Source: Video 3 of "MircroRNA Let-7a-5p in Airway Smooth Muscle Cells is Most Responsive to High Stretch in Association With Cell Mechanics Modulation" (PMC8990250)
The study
The authors culture primary human airway smooth muscle cells, transfect them with let-7a-5p mimics (to raise its level), inhibitors (to lower it) or matching scramble controls, and examine cell shape, stiffness, traction force and migration.

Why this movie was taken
It appears to belong to the scratch-wound test of horizontal migration. A confluent, transfected monolayer was scratched with a sterile micropipette tip, washed, and kept in a microscope chamber with controlled CO2 and temperature. The methods give observation times of 0, 6, 12, 18 and 24 h. The file has 13 frames in a single panel; the interval is not given and no clock or scale bar is visible. The images are greyscale transmitted light, with no fluorescent marker. The file has no descriptive caption or label, so which of the four treatments is shown is unknown.

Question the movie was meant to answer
How do cells at the two edges of the scratch behave over time under this treatment, and does the width of the cell-free gap change?

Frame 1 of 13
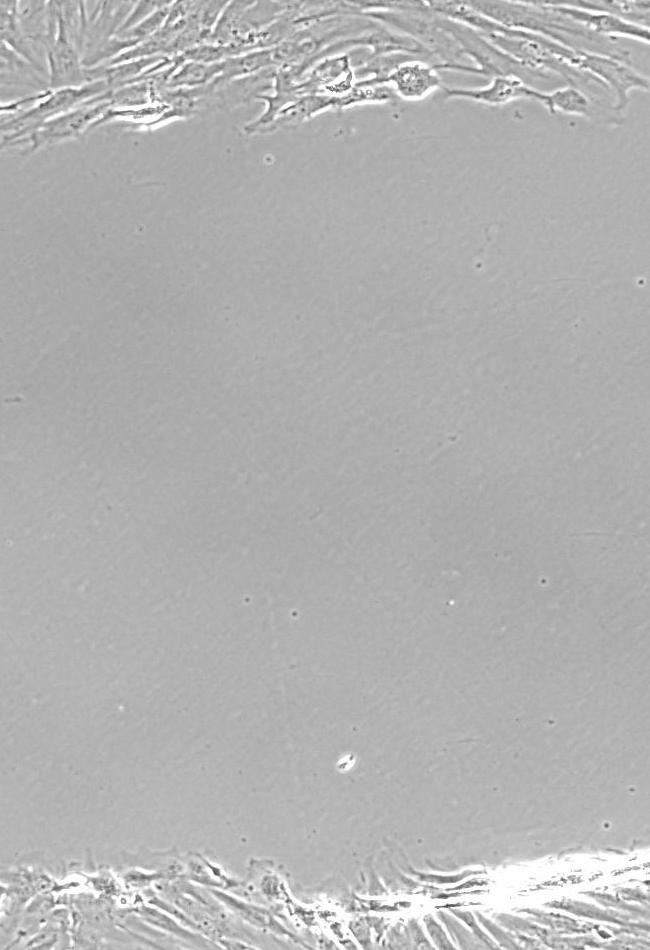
Human airway smooth muscle cells, the contractile cells that encircle the bronchi, have been grown here into a confluent sheet of long, aligned spindles. Each carries actin-myosin bundles anchored to the substrate through focal adhesions. To crawl, a cell must extend actin-driven protrusions, grip with new adhesions, pull, and release its rear. let-7a-5p, like other microRNAs, represses messenger RNAs with matching sites, so changing its level could alter this machinery. The scratch tests that by giving edge cells free space; which treatment these cells received is unknown.

The sheet is freshly wounded, and no cell has yet moved out into the gap. The gap is wide and essentially bare, holding only specks and one small refractile body, probably a loosely attached cell or fragment. Along one margin, spindle cells lie mostly parallel to the cut, with a rounded, granular cell among them that was perhaps damaged or partly detached. Along the other, part of the sheet forms a thick, refractile ridge, probably where cells were pushed up by the tip or recoiled when their tension was released; the cells behind it lie only slightly more oblique to the cut. Fine processes beside the ridge, and thin, ragged veils farther along that margin, reach toward the gap. They could be torn edges and retraction fibres as easily as first protrusions, and one frame cannot tell which.

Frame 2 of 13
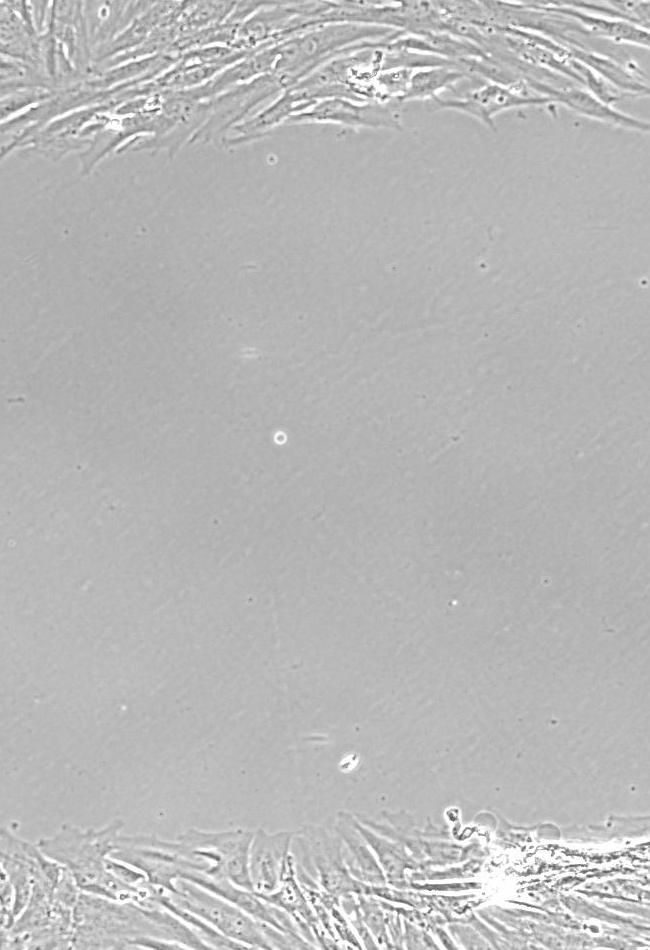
Edge cells on both sides have begun to spread into the wound, and the lower margin is ahead. There the cells have flattened and pushed thin, ragged-edged sheets into ground that was bare, while specks on the substrate have barely shifted, so this is real advance. These sheets look like lamellipodia, which actin polymerisation, probably Rac- and Arp2/3-driven, would push out before new adhesions anchor them.

The thick ridge has partly flattened, with thin lamellae now extending beyond it. This suggests that many of its bunched cells survived and are re-adhering. Two smooth, pale spheres and a twisted refractile strand beside it are probably blebs and debris from cells that did not.

At the upper margin, cells send out shorter, pointed protrusions, but most bodies still lie along the cut, which may slow their forward movement. The rounded granular cell is no longer recognisable there; it either respread or detached. The gap has narrowed only slightly.

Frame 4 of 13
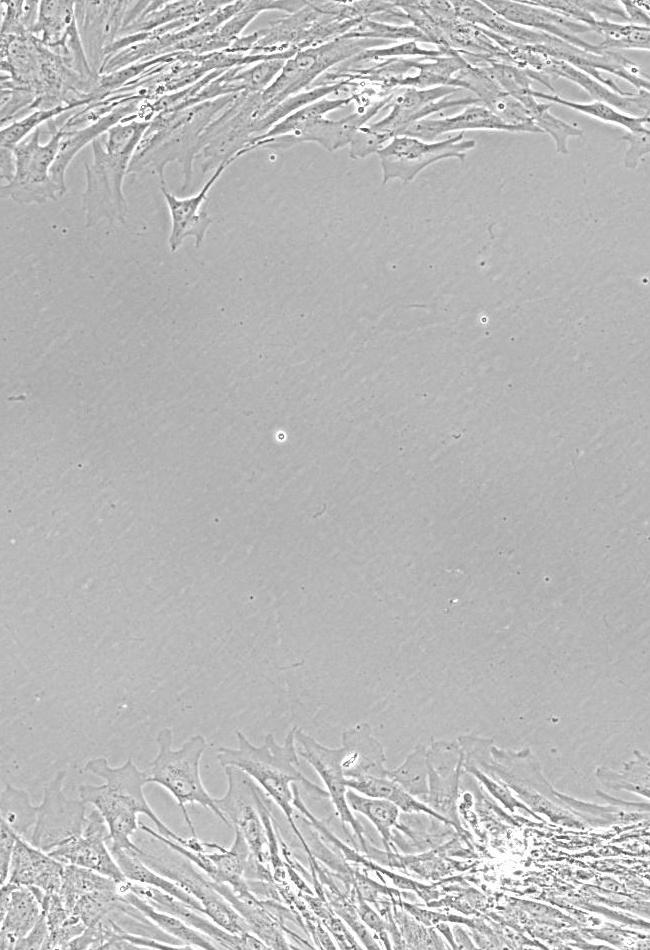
Edge cells have moved from spreading to crawling: along the lower margin, cell bodies now follow their lamellipodia into the gap. Many have turned to point across it, with broad, ragged fronts and narrow tails, and spaces have opened between them. They therefore advance as loosely connected individuals rather than a tight sheet. Actomyosin is probably pulling each body forward while rear adhesions hold, stretching the tails. The front has reached the small refractile body, which never spread and is more likely debris than a live cell. The pale spheres are gone, and more cells are fanning out from the ridge, though its core remains dense.

The upper margin advances patchily. One cell has crawled well ahead but remains tethered by a long, thin process. Another pushed a pointed protrusion into the gap, then pulled it back and spread along the edge, so protrusion does not guarantee progress. The gap is clearly narrower, mostly from below. No mitotic rounding is evident at the fronts, so migration and spreading probably account for this.

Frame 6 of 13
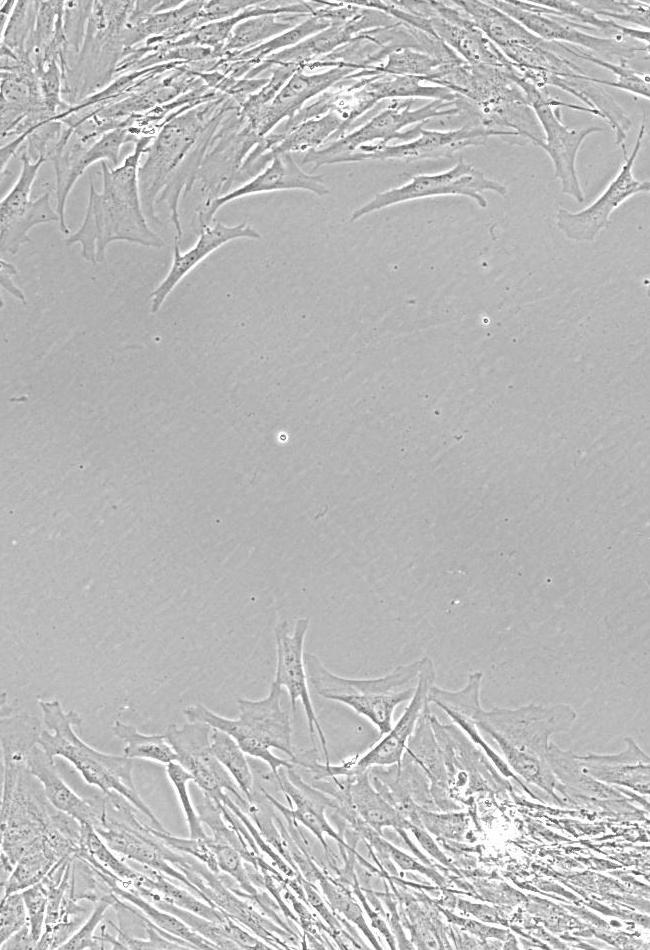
Edge cells are now leaving the sheet as individuals, and this loosens the front as well as advancing it. Along the lower margin, a leader has crawled well ahead with a split, forward-pointing front and thin trailing tails. Beside it, where a cell had briefly drawn up into a ragged, refractile shape, a cell has spread a broad crescent lamella, with its body lagging behind. Bare substrate has opened behind them, so neighbours are not filling in as fast as the leaders move. The refractile debris stayed put while the front passed it, confirming real crawling.

At the upper margin, the tethered cell has freed its long process, probably as rear adhesions let go under actomyosin tension. It advanced quickly at first, then gained little as it turned obliquely. A neighbour has also separated, but lies parallel to the cut. Release from the sheet therefore does not ensure inward polarity; contact guidance or a persistent cytoskeletal axis may compete with free space.

The gap is down to about two thirds of its starting width. Over this interval both margins contributed about equally, as cells moved out from the upper edge too. The ridge's core remains dense but has itself shifted toward the gap, so tissue behind the edge is being carried forward as well.

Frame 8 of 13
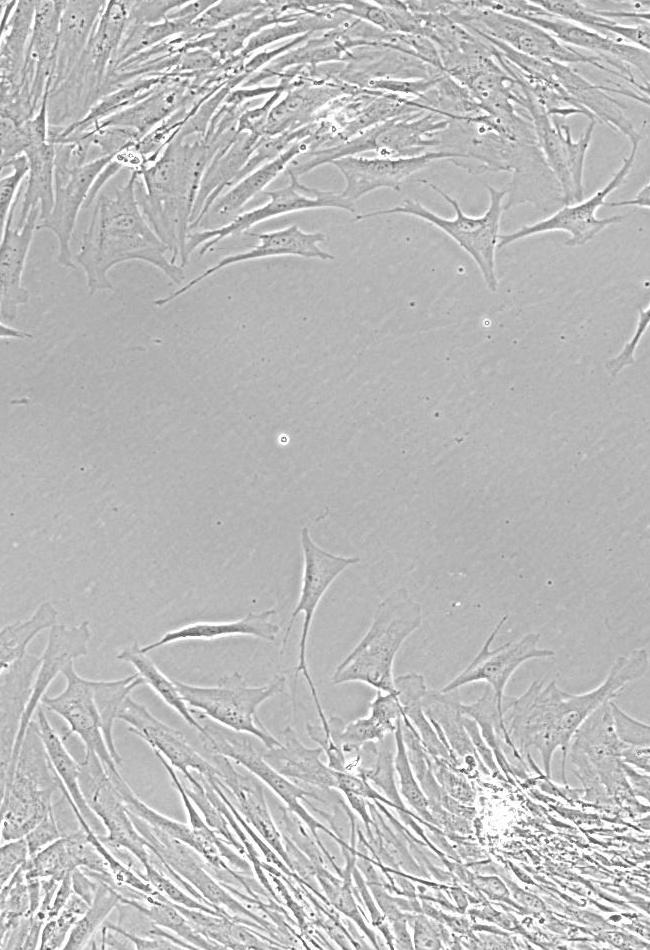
Polarity is now deciding which edge cells make progress. The lower leader has kept its direction: its front and body have moved well into the gap while its two tails have resolved into one long process still reaching the sheet. Protrusion and traction are probably outrunning release of rear adhesions. Beside it, the cell with the crescent lamella first narrowed its front and then brought its body forward, while the spindle next to it drew in to a ragged, compact, refractile shape in which no distinct nucleus can be made out. That could be contraction after its arm let go, or a cell passing through division; this frame cannot separate them. A third cell, probably the one that had just poked into the gap, has detached and lies parallel to the cut.

At the upper margin, the early leader seems to have reversed: its body moved sideways while its former leading end thinned into a tail. Its parallel neighbour grew an inward-pointing branch, so misalignment is not fixed. This suggests Rac-driven protrusion can be re-established at a new site.

The gap is now about half its starting width. The lower margin supplied most of this interval's advance, with bare patches behind the leaders.

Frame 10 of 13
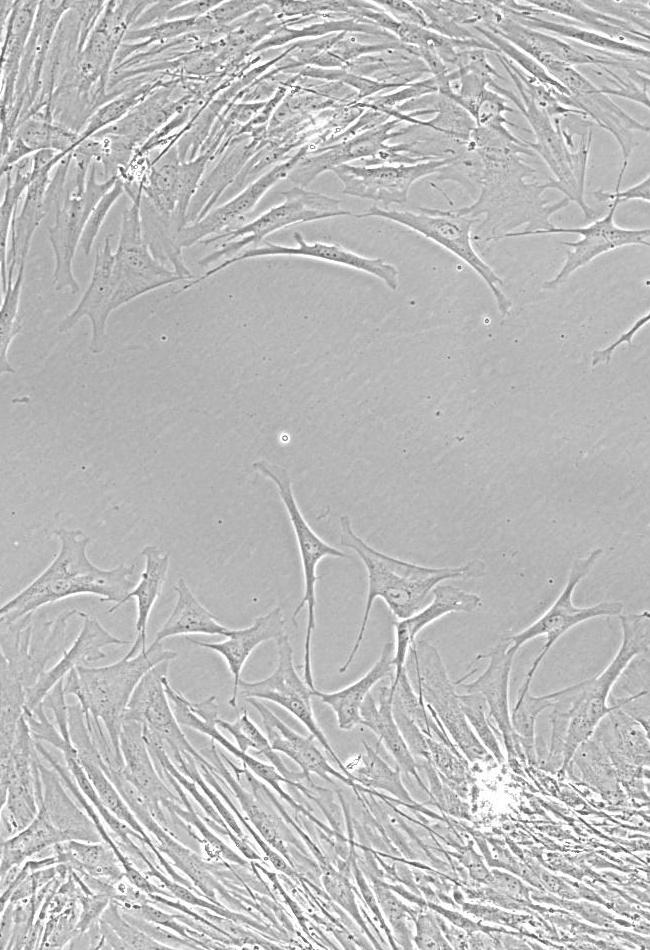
Migration is spreading from a few leaders to more of the edge. The lower leader extends its slender front past the midline of the original wound while its tail tip moves toward the gap and its tail shortens, so rear adhesions are probably releasing and letting the trailing end catch up. Beside it, the former crescent-front cell travels with a broad lamella and its own tail. The ragged, compact cell spread again as a spindle, and where one outline had lain two elongated cells are now seen. Either that cell divided or two overlapping cells parted; the interval is too long to say. More polarised cells emerge on either side, partly repopulating the bare ground behind the leaders.

At the upper margin, the cell with the inward branch has lost most of its side arms and made that branch its main end. The tip reached inward, then drew back slightly, while a large flat cell spreads into the space behind it. The early leader keeps sliding along the cut, which supports its reversal.

The gap narrows again, now overwhelmingly from below. The ridge's core keeps about the same size but has travelled farther toward the gap, so the crowded cells are being carried along with the advancing sheet.

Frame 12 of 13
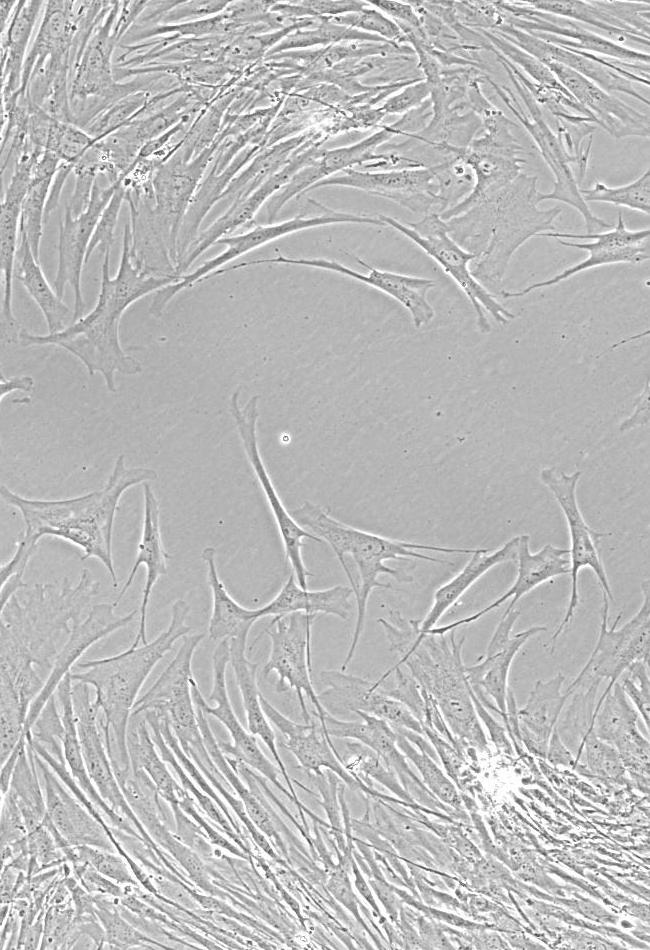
The lower-margin cells are now crossing the wound as a loose wave, with followers moving up behind the leaders. The lower leader's front has passed the small round debris that has sat mid-gap throughout, but its nucleus has advanced only a little. Its thin tail crosses one neighbour and runs onto a follower, where its end is hard to separate, but that end has crept forward much less than the front. Protrusion is therefore outpacing rear detachment, and the cell is stretching. Its broad-fronted neighbour extended a long sideways arm that then thinned, while a front pointing into the gap persisted. Competing protrusions probably share limited actin and adhesion machinery.

At the upper margin, a flat cell has spread inward with several broad lobes, and the sliding early leader has widened and bent its front toward the gap. The inward-branched neighbour has forked but gained little. Behind it, a second, very large flat cell continues to fill the space with a thin lamella; its round nucleus lies beside a bright granule at its border.

The gap keeps narrowing, mainly from below, but more slowly over the latest interval, and remains open.

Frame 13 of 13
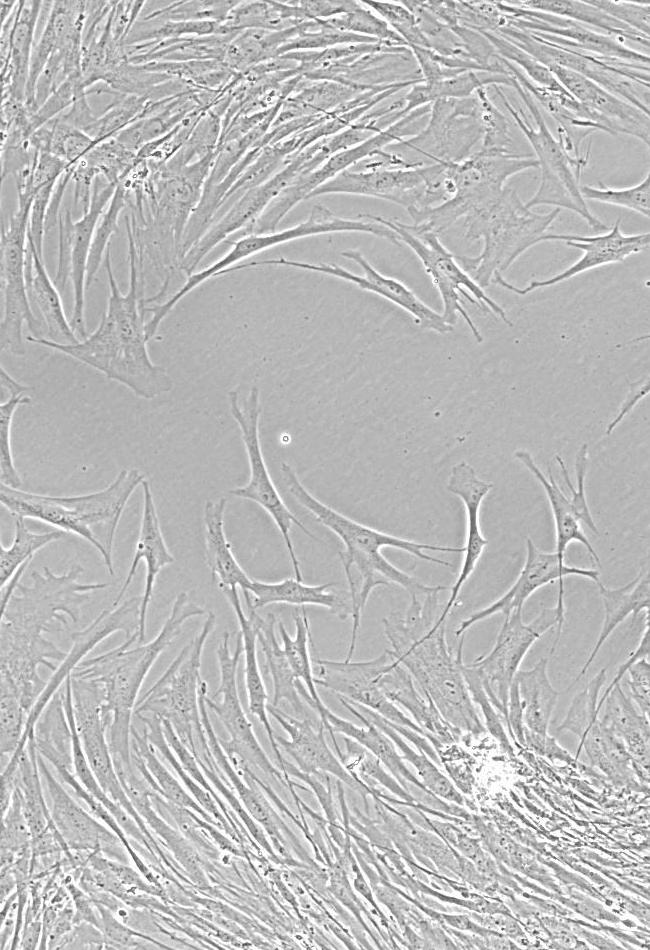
The wound ends much narrower but still open, invaded mainly from below by individually migrating cells rather than sealed by a sheet. The lower leader has switched from reaching to hauling. Its tip has stalled, but its nucleus and body have moved forward about three times as far as in the two previous intervals together, widening and growing a side branch, while its thin tail follows. Actomyosin contraction along the stretched cell probably did this. Its broad-fronted neighbour lengthens its inward front while its sideways arms stay thin. A follower that lay obliquely, touching another cell, has swung to point straight across and surged forward, trailing a long tail. Contact inhibition of locomotion may have redirected it, though one interval cannot show that.

At the upper margin, the flat cell's lobes have merged into a broader front that now reaches as deep as the lower leader's tip beside it, without touching. The early leader has slid along the cut again, so its inward bend gained little depth.

The gap is about a quarter of its starting width. Migration and spreading explain most of the visible narrowing. Without the treatment's identity or a matched control, let-7a's contribution cannot be judged.

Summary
Airway smooth muscle cells form an aligned, contractile sheet. The scratch gives edge cells free space, into which they crawl by protruding, adhering, pulling and releasing the rear, the cycle described for smooth muscle (PMC5385055). No clock is visible; if 13 frames span 24 h, each interval is about 2 h, so the times here are guesses.

In frame 1 (0 h) the wound was essentially bare. By frame 4 (about 6 h) cells had spread ragged, lamellipodium-like fronts, and lower-margin cells were turning into the gap. By frame 8 (about 14 h) leaders had separated, trailing long tails, while many upper-margin cells lay along the cut. From frame 10 (about 18 h) followers partly repopulated the space behind the leaders. The best-followed leader then stretched (frames 10–12) and hauled its body forward with its tip stalled (frame 13, about 24 h). Actomyosin and Rac-driven actin assembly probably power this, but neither was labelled.

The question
Partly answered. The gap narrows in every interval, at a fairly even pace that slows near the end. Its mean width falls from about 78% of the field height to about 16–20%, so roughly a quarter remains; the exact figure depends on whether isolated leaders count as the edge. The lower margin contributes about two thirds overall, although the two were equal between frames 4 and 6. Lower cells orient across the gap and move as loosely connected individuals; upper cells advance patchily, often sliding or reorienting. Migration and spreading explain most visible narrowing. Occasional division is possible: a ragged, compact cell at frame 8 is followed by two cells at frame 10. The paper's other three movies are also unlabelled in the files: two keep roughly half or slightly less of their open area and one nearly closes, so this one falls between. Without knowing the treatments, that ranking cannot show whether let-7a-5p speeds or slows migration.

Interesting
1. The faster margin's cells come to point across the gap (mean angle to the cut rises from about 26° to 59°), while the slower margin's reach only about 37° from 19°. Yet the lower margin already moved twice as far in the first interval, when the angles differed little. Turning may therefore follow advance, or help sustain it, rather than set its initial rate. Scratch damage also differed. Test: scratch sheets aligned on microgrooves, parallel and perpendicular to the grooves.

2. Leaders keep long tails, and bare patches open behind them (frames 6–10); one leader's tip, tail and body then advance out of step (frames 10–13). Rear detachment may limit speed, with weak cell–cell cohesion letting leaders leave. I am moderately confident about the tails, less about cohesion. Test: image paxillin and N-cadherin live, perturb ROCK or calpain mildly, and compare let-7a mimic with inhibitor.

3. The scraped ridge shrinks to a compact, refractile core by frames 4–5, then keeps about that size while travelling toward the gap by about a tenth of the field height, roughly a third as far as the edge. Tissue behind the edge is therefore carried forward too. The core could be a contractile cluster or accumulated dying cells; I cannot tell which. Test: viability dyes, traction force microscopy, and blebbistatin to see whether it relaxes.

